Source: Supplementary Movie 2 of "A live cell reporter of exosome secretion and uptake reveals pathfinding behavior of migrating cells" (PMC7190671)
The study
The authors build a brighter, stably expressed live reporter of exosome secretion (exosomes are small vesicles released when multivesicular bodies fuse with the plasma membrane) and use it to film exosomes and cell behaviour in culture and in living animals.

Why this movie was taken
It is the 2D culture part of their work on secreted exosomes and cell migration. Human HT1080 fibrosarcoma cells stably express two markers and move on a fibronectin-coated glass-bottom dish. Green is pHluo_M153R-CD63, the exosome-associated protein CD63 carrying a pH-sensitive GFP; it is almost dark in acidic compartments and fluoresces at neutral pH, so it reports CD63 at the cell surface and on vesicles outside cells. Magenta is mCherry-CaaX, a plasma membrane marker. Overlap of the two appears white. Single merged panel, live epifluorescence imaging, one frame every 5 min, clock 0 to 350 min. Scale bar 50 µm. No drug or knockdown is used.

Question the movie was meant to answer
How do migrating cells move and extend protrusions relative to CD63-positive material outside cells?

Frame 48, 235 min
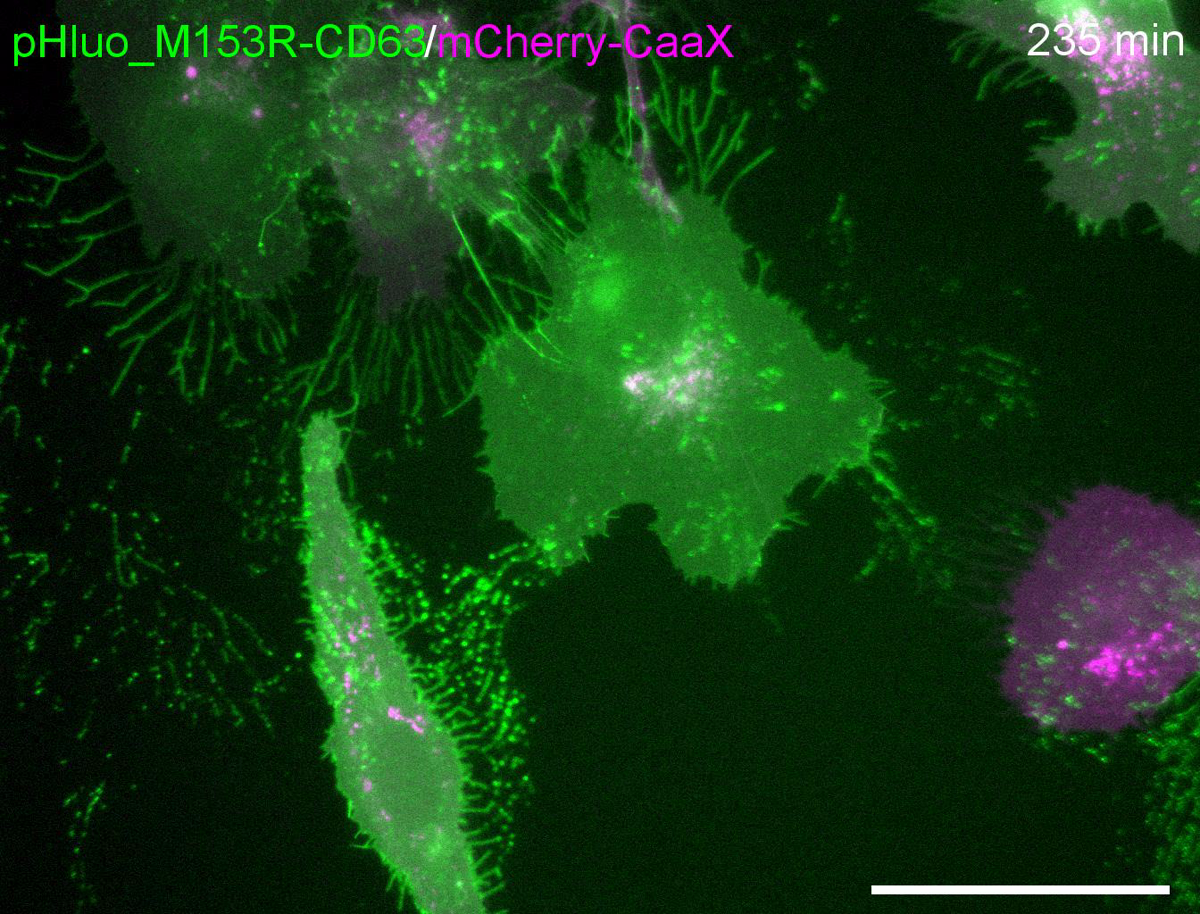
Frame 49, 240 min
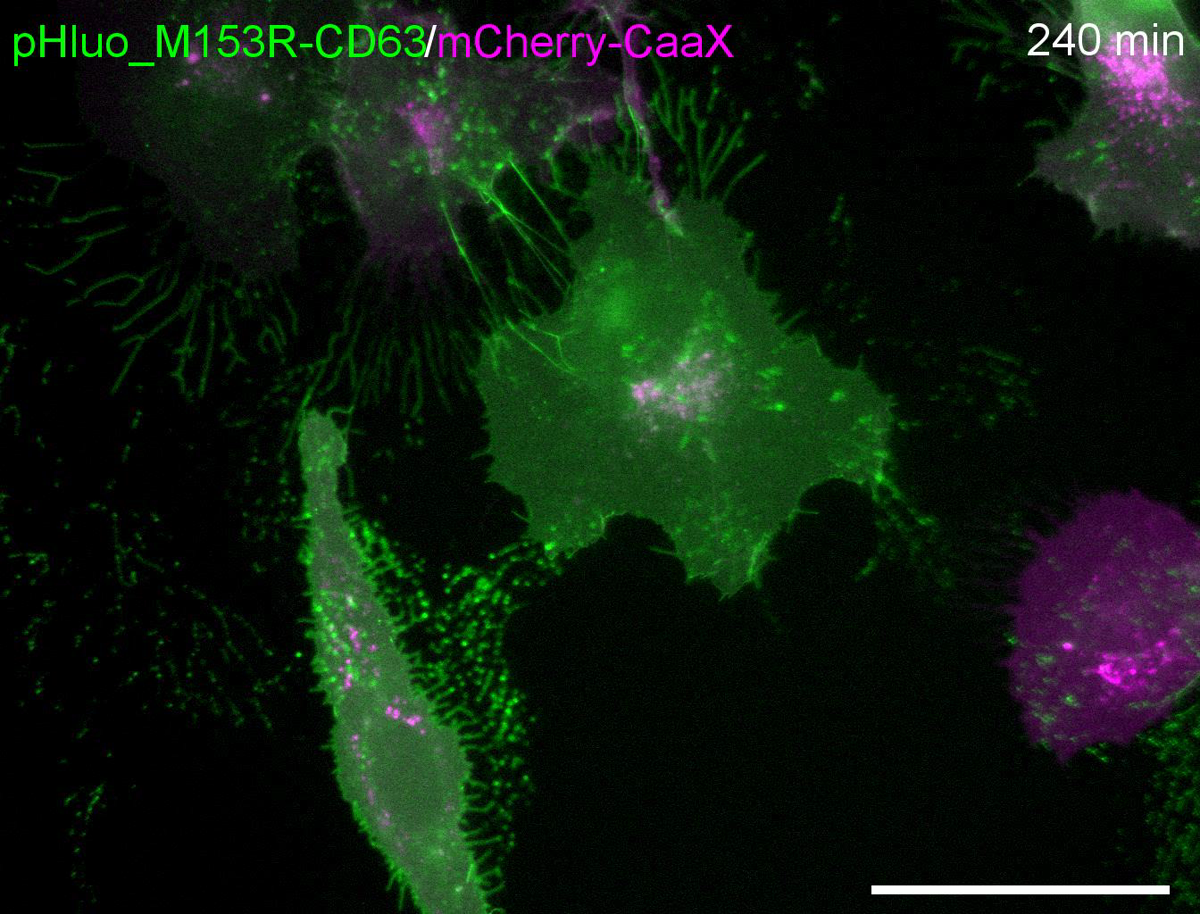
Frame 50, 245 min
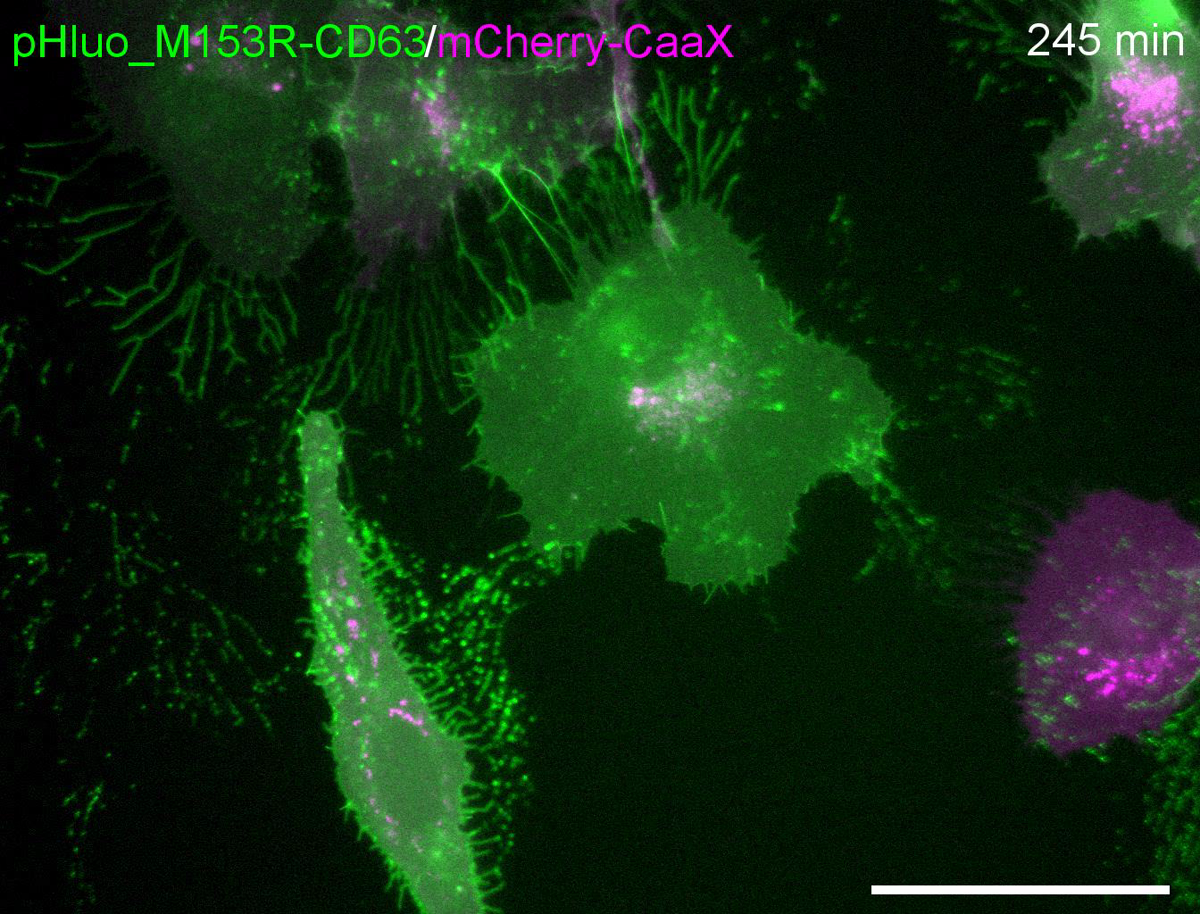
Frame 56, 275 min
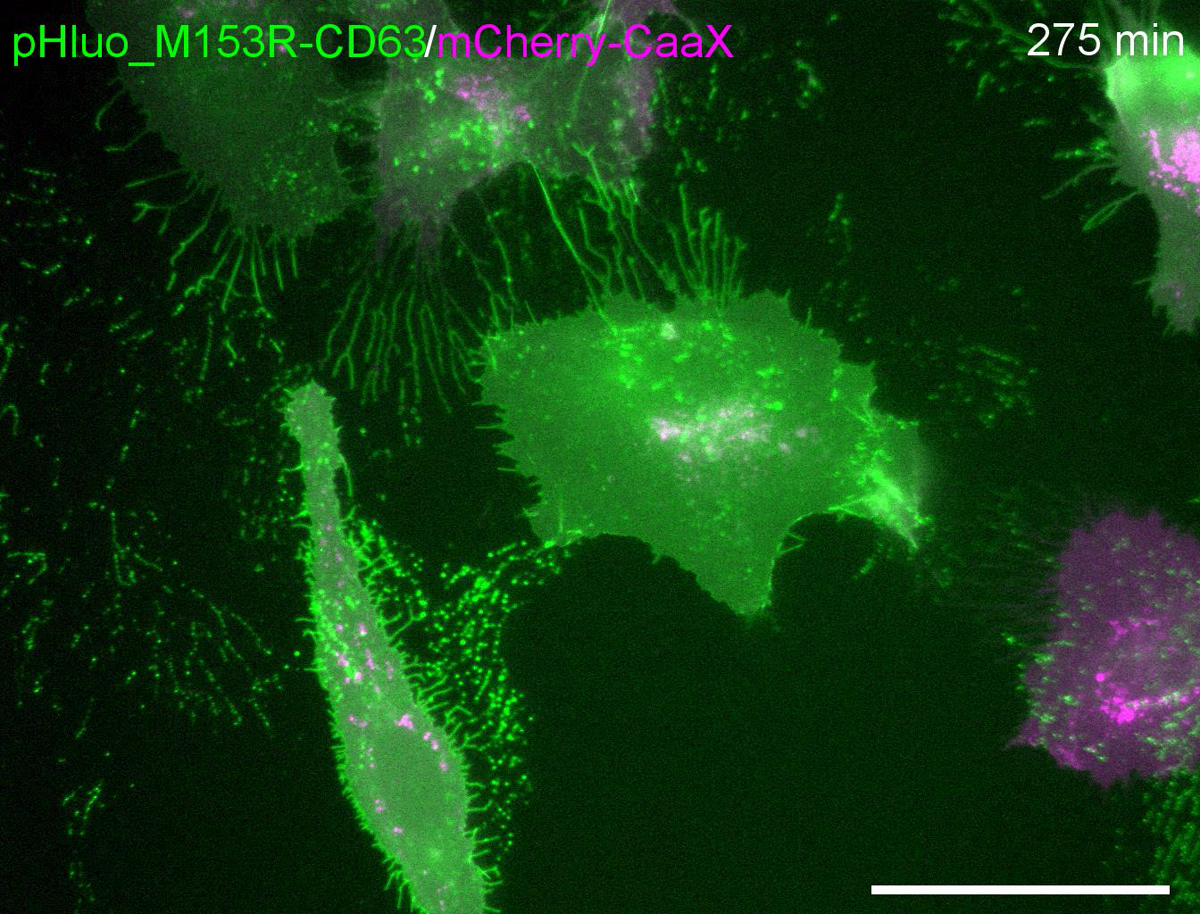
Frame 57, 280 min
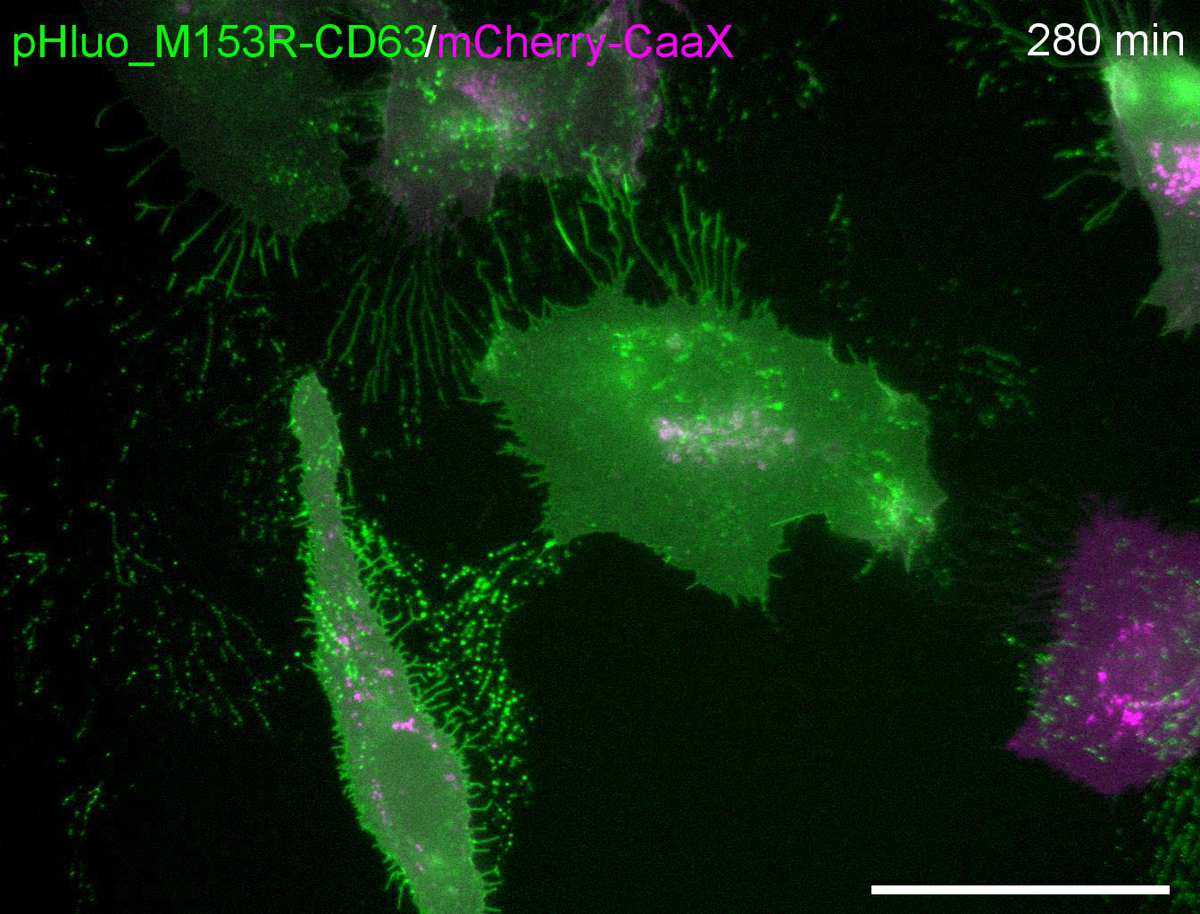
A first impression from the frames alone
A torn piece of a neighbour's tail becomes a travelling, round, mCherry-retaining body that loses its pHluorin-CD63 excess. Seen: the central cell's tail stays stuck to the upper cell's rear and mostly breaks around 265-270 min. A remnant rich in both markers rounds to about 2 µm. By 305 min its CD63 excess is gone, but a small mCherry-rich, sometimes ring-like body persists. By eye it travels roughly 15 µm with the cell between 280 and 340 min, past nearby puncta that stay fixed to the dish, so it is carried by the cell rather than lying beneath it. Known: low pH quenches pHluorin and spares mCherry. Inference: the cell tears off, engulfs and acidifies a piece of its neighbour's process (trogocytosis-like) with no exosome step. This is one example, and epifluorescence cannot prove it is inside the cell.

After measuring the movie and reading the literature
A cell appears to swallow its neighbour's tail tip
In one event, a moving cancer cell carries off the end of a neighbour's tail, and within one 5-minute step that piece loses its acid-sensitive green signal but keeps its red one, as expected if it had been sealed inside the cell and acidified.

The tests that would settle this, confocal depth, restoring pHluorin by neutralisation, and different labels on donor and recipient, cannot be run on this movie. What follows rests on one event.

A CD63-poor, mCherry-rich HT1080 cell drags its tail across a CD63-rich neighbour. From 220 to 265 min the tail end is held at the neighbour's rear margin. It collapses into a remnant bright in both markers, about 2 µm across by 290 min.

Between 300 and 305 min its green excess falls from 0.47 to 0.05 of local cell signal, into the range of random positions, and never returns. mCherry barely changes (1.87, 1.80), nor does area (110, 108 px). Twenty-three neighbouring puncta keep their green. A true focus dip at 280-285 min lowered both channels, so focus does not explain a loss of green alone. The body then travels a net 14.9 µm by 350 min, past puncta fixed to the dish. It jumps 5 µm in the critical step, but no comparable mCherry blob lies within 12 µm before or after.

An mCherry thread runs from the body to the cell margin, so the first reader's break at 265-270 min may not be final. This evidence is mixed. The thread passes both tests at 290 min and one of two at 295 and 300 min; it is absent at 305 min, but also undetected at 275-285 min. By eye it reaches the donor at 300 min; the automated gap measure does not prove this. It may be the old tail stretched thin, or a new attachment.

The best reading, about 75% likely, is trogocytosis followed by acidification. CaaX-mCherry faces cytosol and is spared. The timing agrees with exosome uptake in this paper (median 7 min) and bead uptake in epithelial cells. Inside location, low pH and any role of the thread are inferred. An outer-surface fragment or an identity swap remain the main rivals.

The paper uses this movie for pathfinding; Fig. 4a shows the tail at 4 h without comment, and Fig. 7 covers exosome deposits only. No supplementary legend covers the event. None of five other movies showed a second case in sampled frames, a weak absence.

The kind of event is known: Xenopus endoderm cells detach tails by trans-endocytosis, and Eph/ephrin trogocytosis occurs in HeLa cells. What is left as new is one record of a neighbour's tail tip losing pHluorin but not mCherry in HT1080 cells without added ligand, perhaps as its thread is lost. The authors' 31 2D movies could show how often it happens.

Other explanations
1) Fragment on the outer surface. For: widefield gives no depth. Against: surface pHluorin should stay bright. About 0.08. 
2) Identity swap with an endolysosome during the 5 µm jump. For: 5-min sampling; lysosomes here are mCherry-positive. Against: matching brightness and area in consecutive frames, no comparable blob within 12 µm before or after, nothing green left behind. About 0.06. 
3) CD63 cleaved or sorted away without acidification. Not excluded; it would have to be as fast. About 0.05. 
4) A migrasome-like swelling taken up. Differs mainly in name; against, the body forms from the contracting tail end. About 0.03. 
5) Focus, bleaching or display gain. Against: constant mCherry area, stable puncta, and a focus dip at 280-285 min that lowers both channels. About 0.02. 
6) Body on the dish. Against: 15 µm travel past fixed puncta. Under 0.01. 
On the thread: the donor's edge advances towards the recipient at 290 min (a check picture), so it may be newly drawn or re-attached rather than left from the original tail; its absence at 275-285 min favours that or a faint, out-of-focus tube. Not decided.

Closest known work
PMC5589415 (opened in passages), nearest: Xenopus endoderm cells free and retract tails with ephrinB1 trans-endocytosis, giving cytoplasm-filled double-membrane vesicles. Same: tail detachment with a neighbour's piece engulfed. Differs: embryo; no pH reporter in the passages read. 
PMC6781437 (opened in passages): EphB/ephrinB trogocytosis between HeLa cells, live contact, scission and uptake, with Gulp1, Tiam2 and dynamin. Same: human cancer cells in culture. Differs: engineered ligand and receptor; no pH reporter in the passages read. 
PMC7190671 (source, opened): pHluorin loss after exosome uptake; different cargo. 
PMC2699028 (opened in passages): acidification about 3.5-4 min after bead entry; different cargo. 
PMC9023195, PMC12365025 (abstracts only): migrasomes taken up by surrounding cells. 
LEFT AS NEW: one live record, in HT1080 cells without added ligand, of a tail tip losing pHluorin but not mCherry after uptake.

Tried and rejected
Display gain, defocus, bleaching, movement off a green punctum and stage drift do not explain the green loss. Green rods beside the body at 285-300 min add to its green, but the body is also green at 270-275 min with no adjacent rod (a check picture). My earlier claim that a thread joined the two cells for about half an hour is withdrawn: it is detected only at 290-300 min, with one test failing at 295 and another just missing at 300 min. No true ring. No fragment uptake seen in Movie 3 at 20-min steps. 'No exosome step' cannot be tested.

